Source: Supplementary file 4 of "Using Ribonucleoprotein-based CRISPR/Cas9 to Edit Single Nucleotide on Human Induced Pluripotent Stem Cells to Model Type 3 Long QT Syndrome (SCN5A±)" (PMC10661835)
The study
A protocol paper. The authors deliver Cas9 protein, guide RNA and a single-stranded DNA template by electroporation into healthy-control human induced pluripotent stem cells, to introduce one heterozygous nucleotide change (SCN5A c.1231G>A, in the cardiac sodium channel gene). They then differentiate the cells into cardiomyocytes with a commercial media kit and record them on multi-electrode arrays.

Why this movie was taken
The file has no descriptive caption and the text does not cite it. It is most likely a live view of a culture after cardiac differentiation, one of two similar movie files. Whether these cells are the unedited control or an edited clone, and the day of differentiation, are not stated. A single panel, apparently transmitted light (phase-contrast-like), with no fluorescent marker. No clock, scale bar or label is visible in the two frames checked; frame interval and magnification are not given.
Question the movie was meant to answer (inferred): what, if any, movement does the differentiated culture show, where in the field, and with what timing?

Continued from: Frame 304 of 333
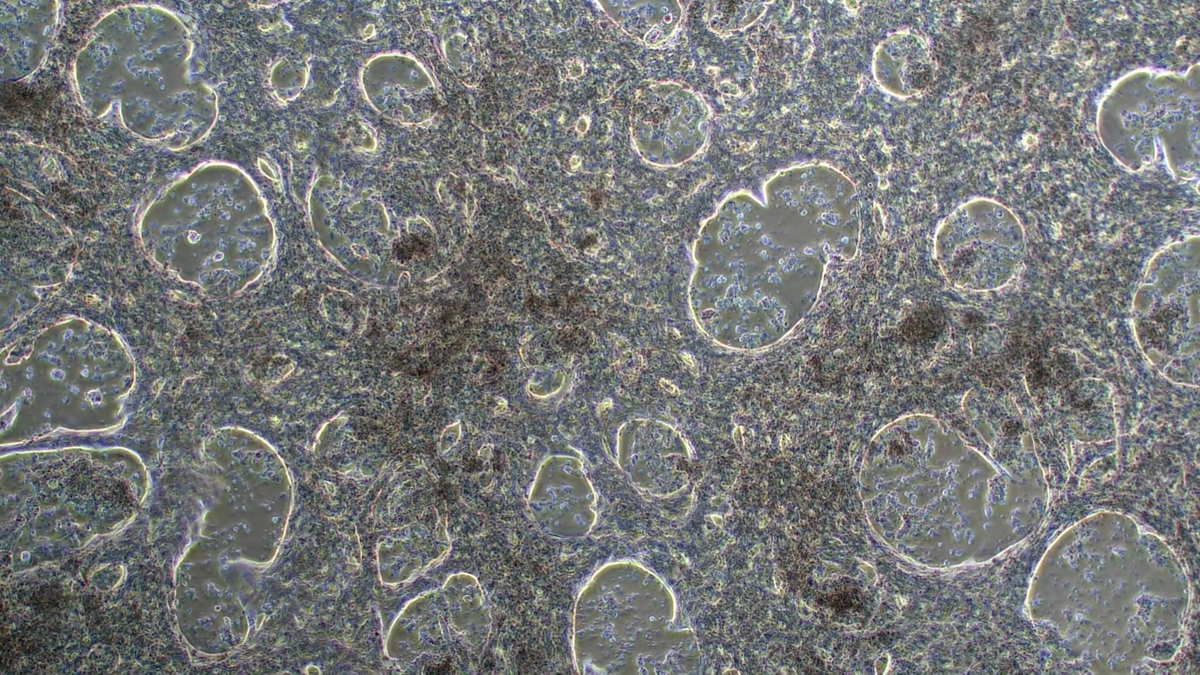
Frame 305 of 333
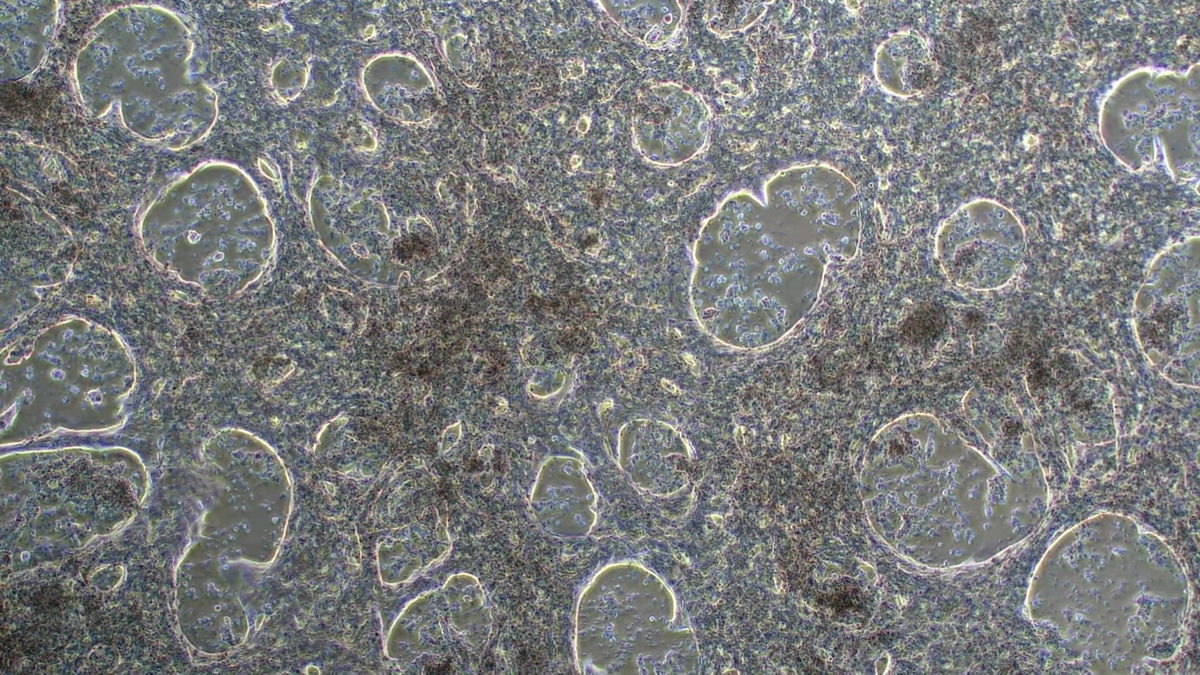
The sheet is in the middle of its return. In this single frame the dense cluster, the bright cell near the right margin and the left rims of the openings there step away from the central patch, and more than half of the whole displacement is undone. The left rims of openings just right of and below the patch move inward too, while the left-margin opening barely moves and every notch persists, so this is tissue deformation, not a stage shift.

If the widened state was contraction, calcium clearance has freed myosin and stretched matrix and neighbours are restoring tissue length, unusually fast for relaxation of immature cells. If it was the relaxed state, the cells are now shortening after a shared trigger, which would explain why the rims step so nearly together. All the returns so far have been this quick, so the abruptness is a property of the tissue and not a sudden display of hidden displacement.

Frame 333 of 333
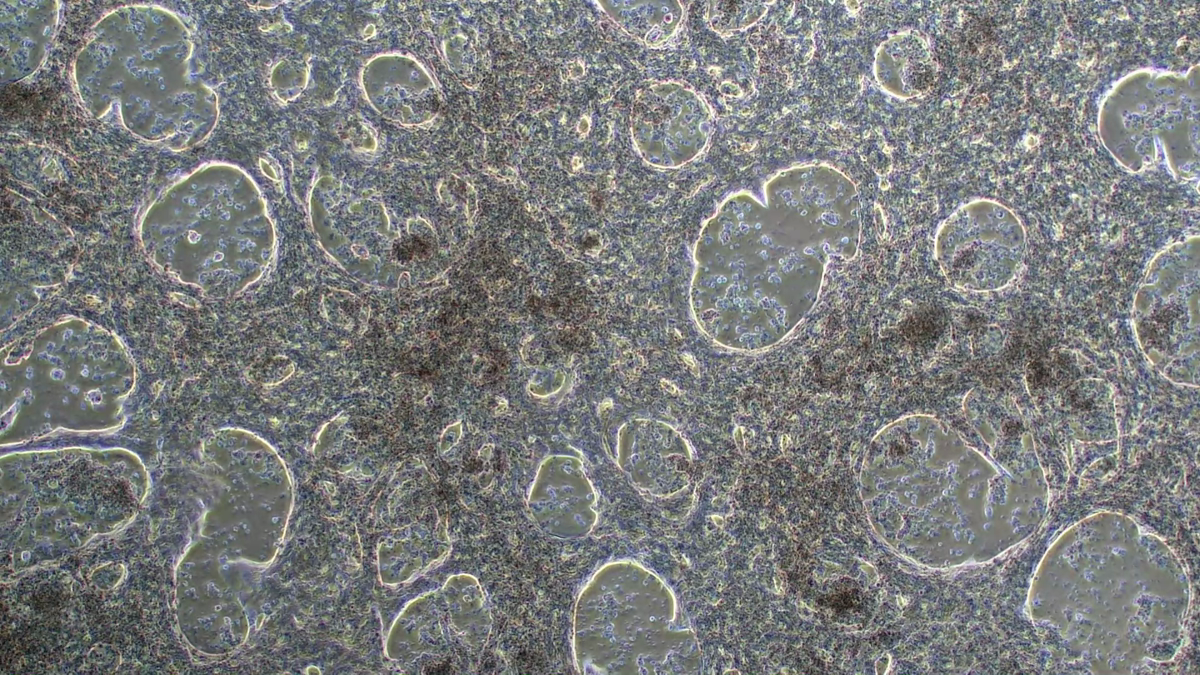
The sheet completes its return by frame 307, holds the narrow-opening outline to about frame 319, and then widens again over frames 320 to 323. It remains wide to the end. Left rims near the right margin and the lower rim of the notched opening move by their usual amounts and every notch stays in place. No return follows, because the recording ends only about 11 frames into a phase that recently lasted more than 20.

Across the movie the sheet widens ten times and returns nine times, with nearly the same pattern and size of movement, so the tissue is beating and not remodelling. The narrow-opening phase stays near 15 to 18 frames, while the widened phase ranges from 7 to 25 and lengthens late, taking the cycle from roughly 30 to 36 frames to about 40. Which phase is the contraction stays uncertain: tissue compaction favours the wide one, and stereotyped duration with an abrupt, synchronous start favours the narrow one. Nothing here tests sodium channel function or repolarisation.

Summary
These human iPSC-derived cells form a crowded, probably multilayered sheet with dense patches and rounded openings, and the sheet beats. If the moving cells are cardiomyocytes, spontaneous depolarisation opens Nav1.5 and then L-type calcium channels; calcium released from the sarcoplasmic reticulum lets myosin shorten the cells, gap junctions spread the signal, and calcium clearance lets stretched neighbours recoil.

The sheet keeps its architecture throughout, but alternates between two states. Openings widen near frames 13, 35, 71, 100, 133, 164, 199, 239, 281 and 321, and narrow again near 20, 55, 84, 117, 148, 182, 222, 265 and 304. The movement is small (about 2% of the notched opening's height, about 5% of the width of the small round one beside it), yet it repeats with almost the same pattern and size each time. Frames 1, 57 and 120 look alike because all fall in the narrow state; 205 and 333 fall in the wide state. A very slow sideways slide of the whole sheet accounts for the extra shift at the left margin.

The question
Largely answered. Movement is found across much of the field, and opposite rims move in opposite directions, so it is tissue deformation and not a stage shift. It is strongest at the lower rim of the notched opening, at the small round openings and at left rims of right-hand openings; the left-margin opening barely moves. Widening starts above and to the left of the central patch and reaches right-hand and lower rims up to about three frames later; narrowing is more nearly simultaneous. After a short first cycle, widenings come 29 to 36 frames apart, then about 40 to 42 apart from frame 199 on, a fairly regular rhythm that slows modestly. The frame interval is unknown, so this is not a rate. Cardiomyocyte identity, genotype, sodium current and repolarisation cannot be judged.

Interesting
First, the movie does not say which state is contraction. When openings are wide, the tissue between them is on average slightly compacted, as if shortening. But the narrow state lasts a nearly constant 15 to 18 frames and begins abruptly and together, while the wide state varies from 7 to 25 frames, as a pause would; cells aligned around the openings could then be squeezing them like rings. In human iPSC-cardiomyocytes, contraction can push some regions away from the beating focus (PMC3984432), so direction alone does not decide. My confidence is low either way, with timing favouring the narrow state. Calcium imaging alongside the video, and actin staining of the rims, would tell.

Second, the slowing comes mainly from a longer wide phase. If that is the pause, pacemaking is slowing, perhaps from cooling on the microscope or loss of carbon dioxide; if it is the contraction, the plateau is lengthening. I am confident of the slowing, not of the cause. Recording under controlled temperature and gas with simultaneous field potentials would separate these.

Third, thick patches behave differently: tissue in and around the central one compacts in the wide state, while some smaller dense patches to the right spread. They may be contractile clusters beating against softer neighbours, or piled-up cells stretched passively. My confidence is low. Troponin T staining and local calcium imaging would test it.

